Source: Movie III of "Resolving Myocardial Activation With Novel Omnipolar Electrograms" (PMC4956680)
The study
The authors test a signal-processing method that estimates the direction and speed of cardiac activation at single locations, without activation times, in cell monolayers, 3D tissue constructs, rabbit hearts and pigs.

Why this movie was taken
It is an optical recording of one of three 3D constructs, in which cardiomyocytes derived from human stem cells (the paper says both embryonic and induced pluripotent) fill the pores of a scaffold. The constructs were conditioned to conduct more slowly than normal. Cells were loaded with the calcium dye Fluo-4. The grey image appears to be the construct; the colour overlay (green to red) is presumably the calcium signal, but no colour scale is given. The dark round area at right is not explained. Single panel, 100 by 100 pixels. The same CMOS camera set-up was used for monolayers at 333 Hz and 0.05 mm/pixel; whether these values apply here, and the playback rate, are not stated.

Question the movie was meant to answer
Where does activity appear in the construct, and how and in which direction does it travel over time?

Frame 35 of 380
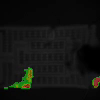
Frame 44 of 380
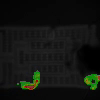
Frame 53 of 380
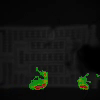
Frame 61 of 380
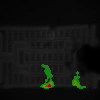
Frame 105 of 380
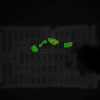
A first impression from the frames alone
The core of this loop looks like a thin line of block, with excitation passing in opposite directions on its two faces about half a circuit apart. Seen: the top of the inner arm reaches one point in the lattice at frames 31 and 211. The deep tip of the returning limb reaches almost the same point from above at 131 and 311, with a trace there at 322. In the close-ups these sites are only about two or three image pixels apart, yet they fire about 100 and then 80 frames apart. Above the strip, activity steps toward the original end (121, 131, 149). Below it, activity steps away from that end (11, 31, 51, then 191, 211, 230). Known: opposite travel across a narrow line, with double activation along it, is the signature of a line of block at a re-entrant core. Inference: this loop turns around a thin slit, perhaps a scaffold strut, a poorly filled pore row or a functional block, rather than a broad obstacle or a point pivot. The notes recognised a pivot but not this geometry. A single-location direction method would face two opposing fronts here, which bears on the study's aim.

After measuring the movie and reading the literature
Rotor turns around a thin line
In one patch of human stem-cell heart tissue, a circling wave turns around what looks like a thin line rather than a point: its two sides, a few pixels apart, fire almost half a turn apart in both recorded turns.

What cannot be tested comes first. The movie shows a thresholded overlay that seems to mark only the upstroke, so block, double peaks and cause cannot be read directly. There is one construct, one movie and two turns.

A wave of calcium activity circles in a scaffold of human heart cells every 182 frames. Inside the lattice, near rows 66-68, its timing is cut by a sharp discontinuity. In 11 adjacent columns, tissue just above fires more than 60 frames, mostly 73-84, out of step with tissue just below, nearly half a turn, with at most three unlit rows between. Of 9,115 pixel pairs two apart, 19 differ by over 40 frames: 14 on this line and five at its left end. The line keeps its place in both turns and appears in luminance, although strict thresholds leave six columns and single turns widen some gaps.

The claim of opposite travel needs narrowing. Below, the front runs rightward along the line. Above, it runs down and left, mainly into the line. Only the along-line parts oppose.

Is the core a line? A round point gives four columns with a large jump, a fitted slit 11, and the movie 13. The slit fits best (9.3 frames rms, against 11.6 for a stretched point and 12.2 for a round one), but misses by 14.8 near the line. A point stretched four- to six-fold gives nine to 11 columns, so it comes close. I hold a line-like core at about 70%; very slow crossing and a strongly stretched pivot are the main rivals. The unlit ends could hide a wider obstacle.

The cause is open. The wave crosses the same rail farther right, and two other rails, with none of 101 columns delayed, so a strut alone is not enough.

In the mouse monolayer rotor the same measure finds two columns and five rows, a more point-like tip. No other construct movie exists.

The source reports a counter-clockwise rotor with a core at left and, in its supplement, two counter-rotating rotors, but no line. Its core star lies on the movie's line and its curl patch is elongated. Its activation map puts the sharp edges about 12 rows higher, which counts against a fixed line unless it shows another beat.

Line-shaped cores are known: in HL1-6 monolayers five of 27 re-entries turned around a single line of block. What remains new is one human scaffold case. For omnipolar mapping, all 12 simulated cliques spanning the line mix timings about 88 frames apart; its effect on the real method is untested.

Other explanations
1. Very slow but continuous conduction across the strip: about 12%. Cannot be excluded without traces. Eight pixels in 2x2 blocks light at both times; probably compression bleed, but this is also what slow or double activation might show.
2. Point pivot stretched by strong anisotropy: about 10%. A round point gives 4 columns over 50 frames and is excluded; a 4-6 fold stretch comes close to the data, yet the free fit chose only 1.35 and did worse than the slit. In practice a strongly stretched pivot and a short line are nearly the same thing.
3. Broad inexcitable obstacle: about 4% for the middle, where 0-3 unlit rows separate the faces; open at x=14-22 and x=33-38.
4. Two layers at different depths seen in projection: about 3%, untested.
5. Display or compression artefact, splice or drift: about 1%. No duplicated frames, line repeats, seen in luminance.

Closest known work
Nearest: PMC6004038 (opened). Calcium imaging of HL1-6 monolayers: 5 of 27 re-entries turned around a single line of block, 16 of 27 around cell areas joined by thin lines; lines one or two cells thick, opposite sides out of phase. Same geometry, signal type and test (large delay between neighbours). Differs: mouse cell line in 2D. What is left as new: the same geometry in one human stem-cell scaffold construct.
PMC8494009 (opened): phase defect lines unify block lines and linear-core rotors; simulation and rabbit ventricle.
PMC13710728 (opened): rotors in human iPSC engineered tissue at functional block or cryoinjury, treated as phase singularities; no thin linear core in the passages read.
PMC5715012 (opened): stationary and meandering spirals in 3D human iPSC sheets by motion imaging; no linear core in the passages read.
PMC8446360 (opened): omnipolar method assuming locally plane propagation; no rotor-line case in the passages read.
PMC10604593 (opened): review; no such example in the passages read.
PMC9275727 (abstract only): numerical detection of phase defect lines.

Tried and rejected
Strictly opposite flow on the two faces: the upper front runs mostly into the line. Strut as sole cause: 0 of 101 columns on three rail stretches show a delay over 40 frames. Double-lit pixels as proof of double activation: 8 pixels in 2x2 blocks. Grey-level traces under the overlay: six sampled core pixels vary by 0.5-1 grey level. Figure 3E as confirmation: its edges lie elsewhere. Length in mm: construct pixel size not stated. Correction to my first version: the 19 large pairs split 14 and 5, not 15 and 4.

